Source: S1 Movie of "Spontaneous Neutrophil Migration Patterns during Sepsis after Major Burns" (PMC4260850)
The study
The authors isolate neutrophils from the blood of patients with major burns and of healthy volunteers, load them into microfluidic devices, and measure how they move through narrow channels with or without a chemoattractant, looking for links with sepsis.

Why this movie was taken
It is the healthy-volunteer example. The printed label reads "fMLP gradient" (fMLP is a chemoattractant, primed at 100 nM); the donor is known only from the caption. Cells are unlabelled, in greyscale transmitted light, at 37 °C. The side channels (6 µm wide, 3 µm high, fibronectin added) are vertical here: some straight, others with round posts, a centred rectangle or an off-centred rectangle. The chemoattractant source is in the side channels; the central cell-loading channel is the sink. The loading channel is probably at the bottom edge, but it is not labelled. One frame about every 2 min, printed clock 0 to 120 min. Scale bar 20 µm.

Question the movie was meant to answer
How do neutrophils from healthy people move along the channels and deal with posts and branch points in an fMLP gradient?

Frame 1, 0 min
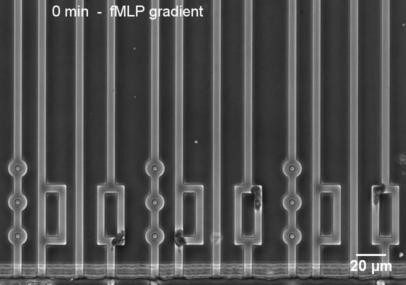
Human neutrophils, each a sphere of roughly 8-10 µm in blood, must squeeze and elongate to enter these 6 by 3 µm channels. In neutrophils generally, fMLP, a bacterial-type peptide, binds formyl peptide receptors coupled to Gi. Signalling through PI3K and Rac then drives branched actin growth at the front, while RhoA and myosin II contract the rear. Confinement lets such a cell push against the walls, so it can move with little dependence on adhesion. The fMLP should rise from the loading channel, probably at the lower edge, into the side channels. The posts and rectangles test whether a cell keeps its direction when its front meets an obstacle or two open routes.

Recruitment has already begun at clock 0. Four dark, granular cells occupy the branched channels: one at the near corner of a centred rectangle, one at the entrance to an off-centred rectangle, and two in the far parts of other centred rectangles, close to where the arms rejoin. These last two are stretched along one arm and around its corner, as expected of confined cells. A faint round body in a straight channel may be another cell. The long straight stretches beyond are empty, so the leading cells have probably only recently entered. A single frame cannot show direction or speed.

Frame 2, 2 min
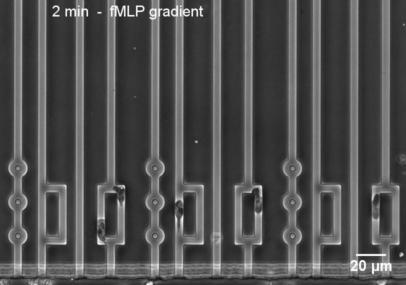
Neutrophils are now clearly climbing the presumed gradient, but not in step. In the leftmost occupied rectangle, the cell at the near corner has probably run the length of its arm, about 30 µm in 2 min, and is turning the far corner. A newcomer occupies the opposite arm. The first cell may have plugged its arm and distorted the local fMLP or pressure there, favouring the other route, though one choice could be chance.

At the off-centred rectangle, the cell no longer reaches into the side branch and has advanced about 19 µm along the straight route, trailing a narrow tail. This suggests that one front won and the losing protrusion retracted, with myosin II probably contracting the rear.

The two cells near the far junctions have not exited: one has barely moved, and the rightmost has withdrawn from its corner and backed about 8 µm down the arm, probably after its front lost dominance. The faint round body has not moved.

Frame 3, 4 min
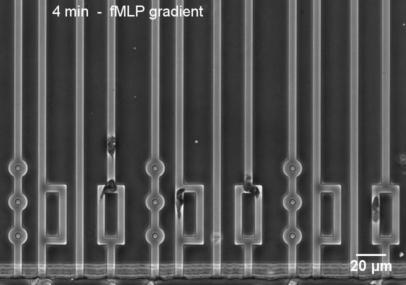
Three of the neutrophils are holding their direction through the junctions where two routes rejoin. In the leftmost occupied rectangle, the leader has probably turned its corner and entered the straight channel, while the follower has run up the opposite arm to the exit. Each covered roughly 35 µm, about 17 µm/min. The follower's tail still bends into its own arm while its body points outward, so it has not doubled back down the arm the leader vacated. Persistent front polarity could explain this, reinforced by rising fMLP beyond the exit.

The previously stalled cell in the middle centred rectangle is now pushing its front into the exit with its rear still around the corner, so its pause was temporary. The off-centred cell has slowed, gaining only about 8 µm as its front reaches the side opening and its tail stays drawn out. It may be sampling both routes there.

The rightmost cell has slipped back a few more micrometres, suggesting weak or unstable polarity. The round body remains still.

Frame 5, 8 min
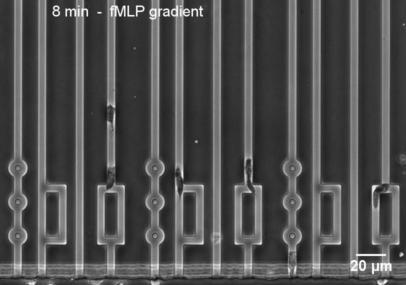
All five tracked neutrophils now point up the presumed gradient, but they advance in bursts. The leader moved about 17 µm in the first 2 min, then only about 4 µm. The follower's front also stalled while its tail left the arm, so front extension and rear retraction can separate in time. Pulsed actin growth is a probable cause; weaker local fMLP guidance is another.

At the off-centred branch, the cell broadened across the opening, then slimmed and continued straight with its tail behind it. Any side protrusion was probably outcompeted by the established front. The middle cell pulled its rear out of the side arm and stretched to about 24 µm.

The rightmost cell corrects my reading of weak polarity: after pausing, it bent around the far corner and reached the exit within 2 min. Meanwhile a new neutrophil has squeezed into a post channel from the lower edge, supporting that side as the loading channel.

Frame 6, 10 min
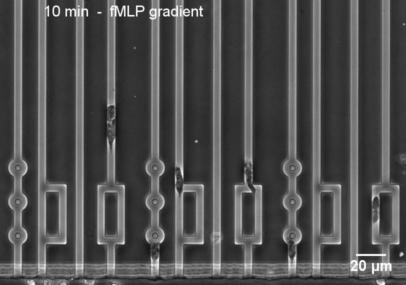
The follower has probably caught the leader: the exit it occupied is empty, and a roughly 26 µm train now fills the channel where the leader was, ending in one drawn-out tail. The leader's front did not advance, while the follower covered about 30 µm, near 15 µm/min. If the leader plugs the channel, it should partly screen the follower from fMLP, so the follower probably ran on persistent polarity or on a signal from the leader. Neutrophils can relay fMLP by releasing LTB4, but nothing here shows it.

The rightmost cell left the exit and now lies wholly within its arm, about 8 µm or more back. My correction was premature: its polarity toward the exit was not stable. The middle and off-centred cells have stalled, the middle one's tail still hooked at the junction.

Recruitment continues: a second neutrophil has entered another post channel, and both newcomers' fronts have reached the first post.

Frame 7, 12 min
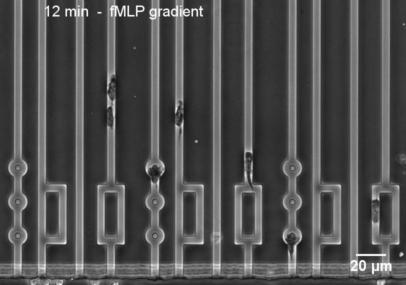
The train has separated into two neutrophils, confirming that the follower had caught the leader. The leader's front gained about 20 µm but the follower's rear only about 10 µm, leaving a gap of about 5 µm, so they move independently rather than as a fixed pair.

The fastest advance is past posts: one newcomer cleared two and reached the third, over 50 µm in 2 min. Its sides and path around them went unseen, but it kept its direction. The second newcomer gained only about 6 µm, its body filling the first post's chamber and its tail drawn out behind. Its front is probably split around the post, with neither half yet dominant.

The off-centred cell ran about 45 µm straight on, so its pause was probably front competition at the opening, now resolved. The middle cell's front crept forward while its tail stayed hooked at the junction, stretching it: rear release seems limiting. The rightmost cell and round body stayed put.

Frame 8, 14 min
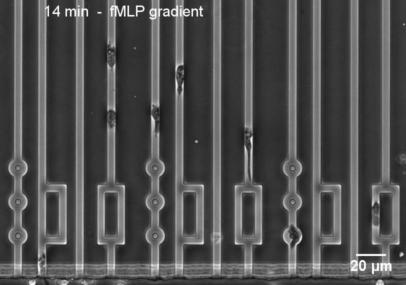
Rear retraction now separates the fast neutrophils from the slow ones. The leader moved about 20 µm, front and rear together, while its follower stayed put and shortened slightly, widening the gap to nearly 30 µm. With open channel ahead, the follower is not physically blocked, so its pause is probably internal, such as a lapse in actin-driven protrusion. Reduced fMLP behind the leader remains possible.

The first post-channel cell cleared the third post, its front gaining nearly 40 µm, and the off-centred cell added about 24 µm with a short tail. The middle cell's front advanced about 16 µm, but its tail still reaches close to the junction, stretching it to about 35 µm. Persistent adhesion to fibronectin or weak rear myosin contraction could hold it there.

At the first post, the second newcomer has pulled in its tail and lies mainly to one side, suggesting one front is winning. The rightmost cell slipped back about 3 µm, and another neutrophil has entered an off-centred channel.

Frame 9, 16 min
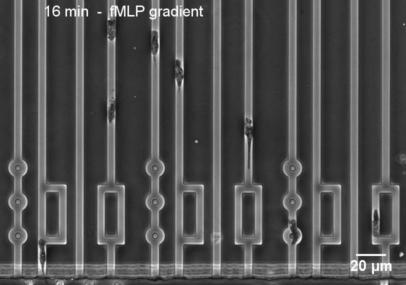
Speed here seems to depend on each neutrophil's own state rather than on its position in the gradient. The first post-channel cell ran about 50 µm, near 25 µm/min, compact with only a short tail, and passed the off-centred cell in the neighbouring channel, which gained only about 4 µm. The leader kept its pace at roughly 18 µm, while its follower has restarted: its front spreads ahead as its rear moves about 4 µm, supporting a temporary internal lapse rather than a block.

The middle cell's tail has come free of the junction and now advances about as far as its front, some 8 µm, so it stays stretched. Myosin contraction may finally have overcome rear adhesion.

At the first post, the second newcomer's front has left the chamber while its body hugs one side, so it has probably committed to that route. The off-centred newcomer's front has reached its first branch opening. The rightmost cell backed about 6 µm further, its tapered end now facing the exit, suggesting reversed polarity.

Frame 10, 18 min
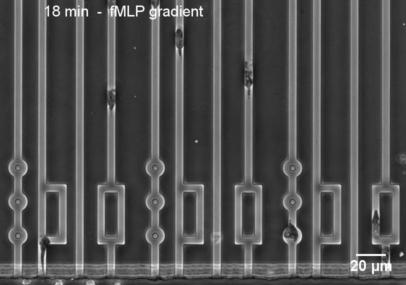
Release of the rear has turned the middle neutrophil from one of the slowest cells into the fastest. Its front gained about 38 µm and its tail about 50 µm, leaving only a short tail, so front and rear are now coupled. This supports rear adhesion as its earlier brake, probably overcome by myosin contraction. The off-centred cell also restarted, moving about 21 µm with little shape change. The follower managed only about 9 µm, while the leader and first post-channel cell are reaching the far limit of view.

Obstacles still hold the newcomers. At the first post, the second newcomer now straddles the post: a lobe has spread around the side it had left empty, while part of its body stays on the other side and its tip has drawn back about 3 µm in the exit. My reading of a committed route was therefore premature; its competing fronts probably remain unresolved. The off-centred newcomer's front has broadened into the first side opening, with a long tail still behind in the straight channel, probably sampling both routes.

The rightmost cell barely moved. Another neutrophil has entered that channel below it, so recruitment continues.

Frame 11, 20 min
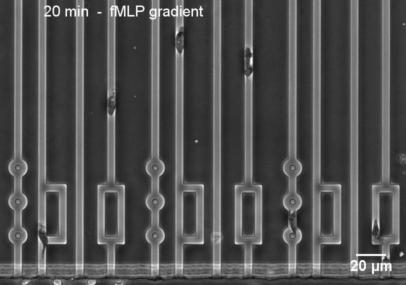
Polarity is now diverging: two neutrophils are getting past their obstacles while others back away. At the first post, the second newcomer has pulled most of its body out of the chamber where it had been held for about 10 min. It now spans the gap to the second post, trailing a tail beside the first, so one front has probably won. The off-centred newcomer's front has gained about 9 µm along the straight route, but its body still bulges into the side opening, so commitment looks likely rather than complete.

The rightmost cell retreated another 6-8 µm to the near corner, its tapered end trailing toward the exit, which strengthens the case for reversed polarity. The neutrophil below it also withdrew by a similar distance; local pressure or flow in their shared channel could contribute.

The follower slipped back about 3 µm, lost its rear tail and now tapers toward the gradient, perhaps beginning to repolarise. The middle cell slowed to about 10 µm, and the older off-centred cell stalled.

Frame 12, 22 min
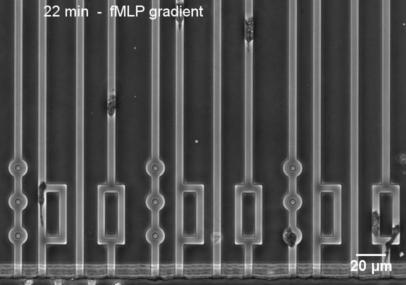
The second neutrophil in the rightmost rectangle has entered the arm its neighbour does not occupy, bending around the near corner with its tail still in the entry channel. This repeats the early choice in the leftmost rectangle, so a plugged arm may bias followers toward the open one, through fMLP supply or hydraulic resistance, though two cases prove little. The resident cell has also regained about 5 µm, its exit-facing end now broad rather than tapered, so its reversal was probably temporary. Both cells backed up together and now advance together, which keeps shared pressure or flow possible.

At the first post, the other newcomer slid back about 10 µm and rounded up in the chamber, so my reading that one front had won was wrong; its polarity has collapsed again. By contrast, the off-centred newcomer committed to the straight route: its front ran about 27 µm to the far junction, trailing a thin tail.

The middle and older off-centred cells resumed, gaining roughly 20 and 16 µm. The follower stayed put, compact and without a clear front.

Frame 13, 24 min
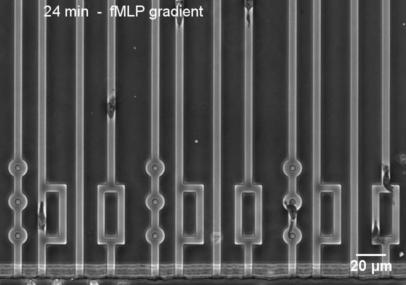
The rightmost rectangle now argues against shared pressure as the main driver, because its two neutrophils have moved in opposite directions. The second neutrophil ran up the open arm, turned the far corner and put its front in the exit channel, roughly 45 µm in 2 min, with its rear still bent into the arm. The resident backed 6-8 µm toward the near corner, its end facing the exit drawn out again like a tail. Its recovery was therefore brief. Two cells sharing the same entry and exit probably differ in how stably Rac-driven fronts and myosin-rich rears stay separated.

The off-centred newcomer has withdrawn more than 10 µm from the far junction, so the commitment I described did not last; its front probably collapsed there. At the posts, the delayed newcomer has repolarised: its front entered the second chamber while its tail trails beside the first post. The middle cell gained about 14 µm, while the follower and older off-centred cell barely moved.

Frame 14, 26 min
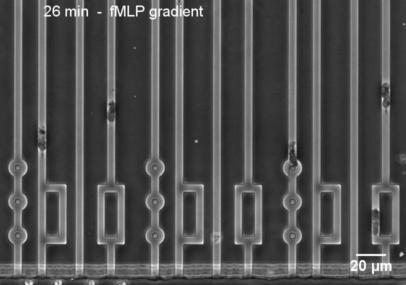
Three delayed neutrophils have cleared their obstacles and run, showing that the earlier hesitation was reversible rather than an inability to move; front competition remains its probable cause. The off-centred newcomer gained about 50 µm along the straight route, so its withdrawal from the far junction was a temporary lapse, not lost commitment as I suggested. The post-channel newcomer, which took about 14 min to get beyond the first post, passed the second and has nearly left the third, its front gaining about 40 µm. The second rightmost cell moved nearly 60 µm beyond its exit.

All three shortened as they ran, with rears keeping pace with fronts, so one Rac-driven front probably now dominates while myosin contracts the rear. The middle and older off-centred cells also advanced, leaving the view.

The rightmost resident has regained about 8 µm, its exit-facing end blunt again, so its polarity probably still oscillates. The follower lost its tapered front and slipped slightly back; with open channel ahead, this favours unstable polarity, and argues against one flow carrying every cell.

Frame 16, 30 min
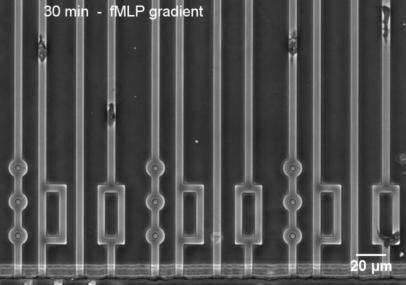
The rightmost resident has pulled most of its body out of its arm and is now stretched across the entry junction, its direction still undecided. It slipped back slightly to the near corner by 28 min, then within 2 min crossed the junction. It now spans the near side of the rectangle, with its body reaching the opposite corner, a thin process still in its old arm and a small lobe toward the entry channel. Probably several actin-driven fronts are competing there. The arm ahead is the one its neighbour used and cleared; a chemical trail could draw it there, but chance is as likely.

The three committed neutrophils ran about 35-54 µm in the first 2 min, then slowed to roughly 15-23 µm. The second rightmost cell stretched to about 25 µm as its rear lagged. Because all three slowed together, a shared cause such as a shallower fMLP gradient or more saturated receptors is possible, alongside coincident pauses.

The follower again lost about 2 µm, and no new neutrophil has entered.

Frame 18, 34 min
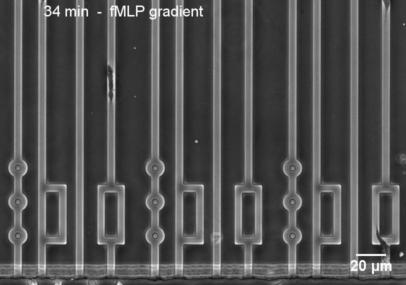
The stalled follower has restarted, so its long pause was a reversible lapse in polarity. Its whole body advanced about 12 µm in the first 2 min. Its front then gained a similar distance while its rear moved only about 6 µm, stretching it to roughly 24 µm. A Rac-driven front has probably re-formed, with myosin-driven rear retraction now lagging. No neighbour in its channel explains the timing, though rising local fMLP could.

The rightmost resident is still undecided. By 32 min it had withdrawn its body from the opposite corner and gathered at the junction, its process in the old arm shortening by a few micrometres. It then slid toward the loading channel while the same process pushed about 5 µm back up the old arm. A tip that advances as the body retreats is probably a weak front rather than only a passive tail, so the cell is pulled two ways.

The off-centred and post-channel newcomers kept moving at roughly 9-10 µm/min at 32 min and have now left the view; only a tapered cell end remains visible at the far limit of the rightmost channel. No new neutrophil has entered.

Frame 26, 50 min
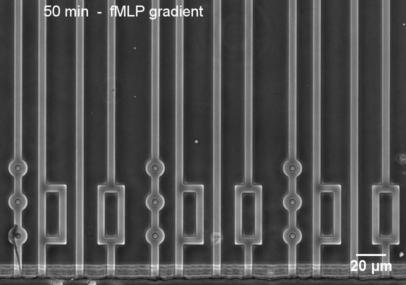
The two neutrophils that hesitated longest have resolved their polarity and left the view, while a newcomer repeats the conflict at a post. The rightmost resident, still pulled two ways at 34 min, had within 2 min probably run up the arm its neighbour used and put its front in the exit. It then moved compactly at roughly 10-15 µm/min, so its old-arm process was a losing front.

The follower's restart failed twice before it held. Its front collapsed about 18 µm by 36 min, lunged forward about 20 µm by 38 min, stretching the cell while its rear stayed put, and collapsed about 14 µm by 40 min. It then ran near 10 µm/min, short and coupled front to rear. In open channel, protrusion therefore repeatedly outran rear retraction; one stable Rac-driven front probably replaced these intermittent ones.

The newcomer entered the leftmost post channel by 38 min and pushed its front past the first post by 42 min. It then withdrew into the chamber and swapped sides of the post, lying on one side at 44 min, mainly the other at 46-48 min and the first again at 50 min, its long tail held behind. Front competition is the likely cause. The still round body is probably not a migrating neutrophil.

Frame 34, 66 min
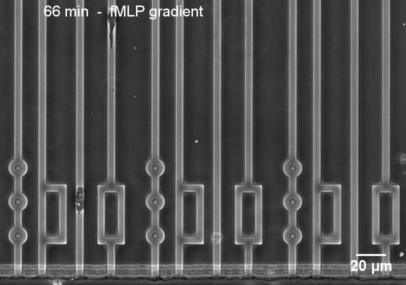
The late-arriving neutrophils show that a well-polarised cell can run at a similar speed whatever the channel shape. The post-channel newcomer, held at the first post at 50 min, reached the second within 2 min, then ran compactly out of view, speeding up from about 20 to 27 µm/min, so one Rac-driven front had probably won.

Another neutrophil reached the leftmost rectangle at 58 min and by 60 min its front was in the exit, its tail still bent into one arm. With both arms empty, no plug explains that choice. It ran near 29 µm/min to 62 min, then halved its speed by 64 min while still compact. It is now slower again and drawn out into a long tail, so its front probably weakened before its rear began to lag.

A third cell has entered a straight channel, with no route to choose, and gained about 45 µm in 2 min as a compact body filling the channel.

Such speeds at about an hour weaken my earlier idea that a shallower gradient or saturated receptors caused the shared slowing, unless that change was transient. The still round body has not moved.

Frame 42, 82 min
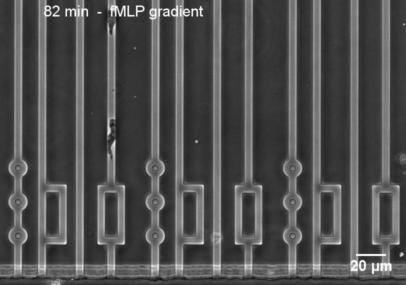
The neutrophils still climb, but reaching the far limit of view does not guarantee continued forward movement. The straight-channel cell kept its compact shape and sped up, covering about 42 µm to 68 min and about 62 µm to 70 min, near 31 µm/min, before passing out of view, probably driven by one stable Rac-driven front.

In the leftmost rectangle's channel, a cell instead shuttles at the far limit of view. It is probably the slow, drawn-out cell, although another could have come down from beyond. It had almost left at 68 min, backed into view by 70, almost left again at 72 and 78, and was back at 74-76 and at 80 min, each excursion about 12-25 µm. At 80 min its broad end faced the loading channel and a thin process pointed up the gradient; by 82 min it had advanced about 8 µm with its rear tapered. Fronts probably alternate between its ends.

A new neutrophil entered this channel by 78 min. By 80 min it was turning one arm's far corner, and it then gained nearly 50 µm, its rear keeping pace despite a tapered tail. The shuttling began before it appeared, so the newcomer did not trigger it.

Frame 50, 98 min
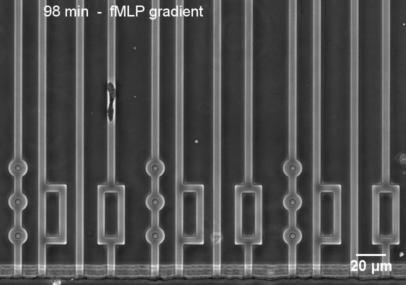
The last neutrophil in view has lost stable polarity in open, straight channel, so losing direction requires no post or branch point. It first ran about 25 µm by 84 min, with front and rear together, then made almost no net progress. Its front backed about 8 µm, regained 12 µm by 90 min, then the cell retreated until, at 96 min, its broad end faced the loading channel and a thin process pointed up the gradient. By 98 min it was broad toward the gradient again, its rear having recovered about 14 µm. Rac-driven fronts probably alternated between its two ends.

The cell beyond it kept shuttling: it backed about 10 µm as the newcomer approached, sprang forward about 27 µm by 86 min, backed about 11 µm by 88 min and was nearly gone by 90 min. The two moved in opposite directions until 86 min but backed and advanced together from 86 to 90 min, so fluid pushed between them is neither needed nor excluded. Earlier cells also stalled in this channel, so weak local fMLP guidance remains possible, perhaps from cells beyond view. No new neutrophil has entered.

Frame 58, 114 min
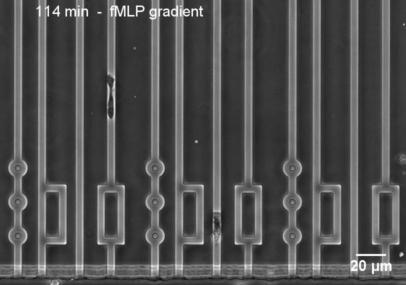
The lone neutrophil above the leftmost rectangle repeated its polarity reversal instead of resolving it, while recruitment into the channels resumed. From 100 to 106 min the cell backed about 17 µm, its broad end facing the loading channel and a thin process pointing up the gradient. By 110 min it had recovered all of this, with its lower end tapered again like a rear. This second reversal comes about 10 min after the one at 96 min, supporting alternating Rac-driven fronts at its two ends, perhaps with delayed inhibition of each. Now it is stretched to about 30 µm with a pinched middle, as if both ends are pulling. Weak local fMLP guidance remains possible.

At the loading channel, a cell pushed about 10 µm into a post channel by 110 min but was gone by 112 min, the only entry in view that turned straight back. By contrast, a compact, granular neutrophil now fills a straight channel at the still round body's position. Its front lies about 40 µm from the channel mouth, and the channel was empty of it at 112 min, so if it entered after that it ran near 20 µm/min. The alternative, that the round body itself became active, would overturn my reading that it was not a migrating neutrophil.

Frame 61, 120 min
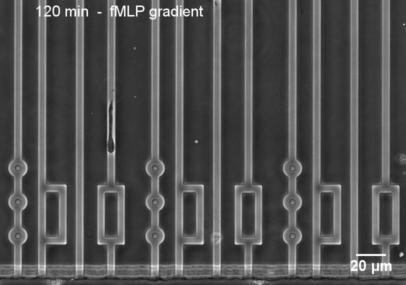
The two neutrophils end the movie with opposite polarity in identical straight channel. The straight-channel cell ran about 55 µm in each 2 min, near 27 µm/min, its granular body compact and its short tail keeping pace; only its rear remains at the far limit of view. The round body reappeared unmoved behind it, ruling out that it became active and supporting my reading that it was not a migrating neutrophil.

The lone cell advanced about 8 µm by 116 min, its lower end tapered, then reversed a third time. Both ends moved about 20 µm toward the loading channel by 118 min, and by 120 min its broad lower end had gained another 12 µm, trailing a thin process up the gradient. This coupled retreat is its largest, so a Rac-driven front probably now faces down the gradient, with myosin at the upper end. Healthy neutrophils here mostly persist past obstacles, but polarity can fail in open channel; weak local fMLP or a cell-intrinsic oscillation could explain this one.

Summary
Healthy human neutrophils migrated from the presumed loading channel up confined channels, probably guided by fMLP receptors signalling through Gi. Rac-driven actin at one front and myosin II contraction at the rear are the likely motors, though neither was imaged. Five neutrophils were inside the channels by 2 min, and further cells entered at 8-18, 38, 58-64, 78 and about 114 min; one pushed into a channel mouth at 110 min and was gone by 112 min. Polarised cells ran compactly at roughly 10-31 µm/min, with front and rear coupled; healthy donors in an earlier device averaged 18 µm/min toward fMLP (PMC2912851). Others paused, stretched or backed up, then usually recovered: one was held by its tail until 16-18 min, one stayed at the first post from 10 to 24 min, and one oscillated in a rectangle arm until about 36 min. Late cells reached similar speeds, so the response had not faded after an hour. Three cells reversed in open straight channel, all beyond the leftmost centred rectangle; the last did so from 84 min and ended at 120 min facing the loading channel.

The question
Neutrophils from this healthy donor mostly moved persistently up the presumed gradient. They passed posts and both kinds of rectangle, and nearly all left the view at the far end. Some passed obstacles quickly (first post-channel cell, 10-14 min); others were held while fronts probably competed (first post, 10-24 min and 40-52 min, the second cell swapping sides of the post). Both off-centred cells kept to the straight route (0-12 and 16-26 min). In centred rectangles they used either arm and continued outward (2-4, 22-26, 58-60, 78-82 min). Exceptions were retreats within an arm and reversals in open channel (34-42, 68-90 and 84-120 min). The movie answers the descriptive question clearly for this donor, but only partly in general: it shows one donor, no gradient-free control and no imaged fMLP.

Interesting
1. A second neutrophil took the arm its neighbour did not occupy (2 min, 22-24 min). In bifurcating channels, closely following human neutrophils alternate branches more often than chance, and the first cell perturbs both the chemoattractant gradient and hydraulic resistance (PMC7220926). That makes a plugged arm plausible here, but confidence is low: there were two cases, and another cell chose between empty arms. Test: count choices against the gap between cells in these rectangles, with a fluorescent tracer, or block one arm with a bead.

2. Three neutrophils reversed without any junction, all in one channel: the follower (34-42 min), the cell at the far limit (68-90 min) and the last cell, whose retreats began about 10 and then 16 min apart (90, 100, 116 min). Competing fronts with delayed inhibition could produce this, as could weak guidance in that channel. Two cells ran through the same stretch without reversing there (4-16 and 60-64 min), so a fixed local defect alone is unlikely. In neutrophil-like cells, weakly polarised, slow cells are the easiest to reverse (PMC8595366). The reversals are clear; their cause is uncertain. Test: image Rac and RhoA/myosin reporters, measure each channel's gradient, and compare uniform fMLP.

3. Rear release seemed to limit speed. The middle cell stretched to about 35 µm with its tail near the junction, then ran about 38 µm in 2 min once it was free (12-18 min). Confidence is moderate for this cell, low for the mechanism. Test: vary fibronectin, block integrins, or inhibit ROCK, tracking both ends.

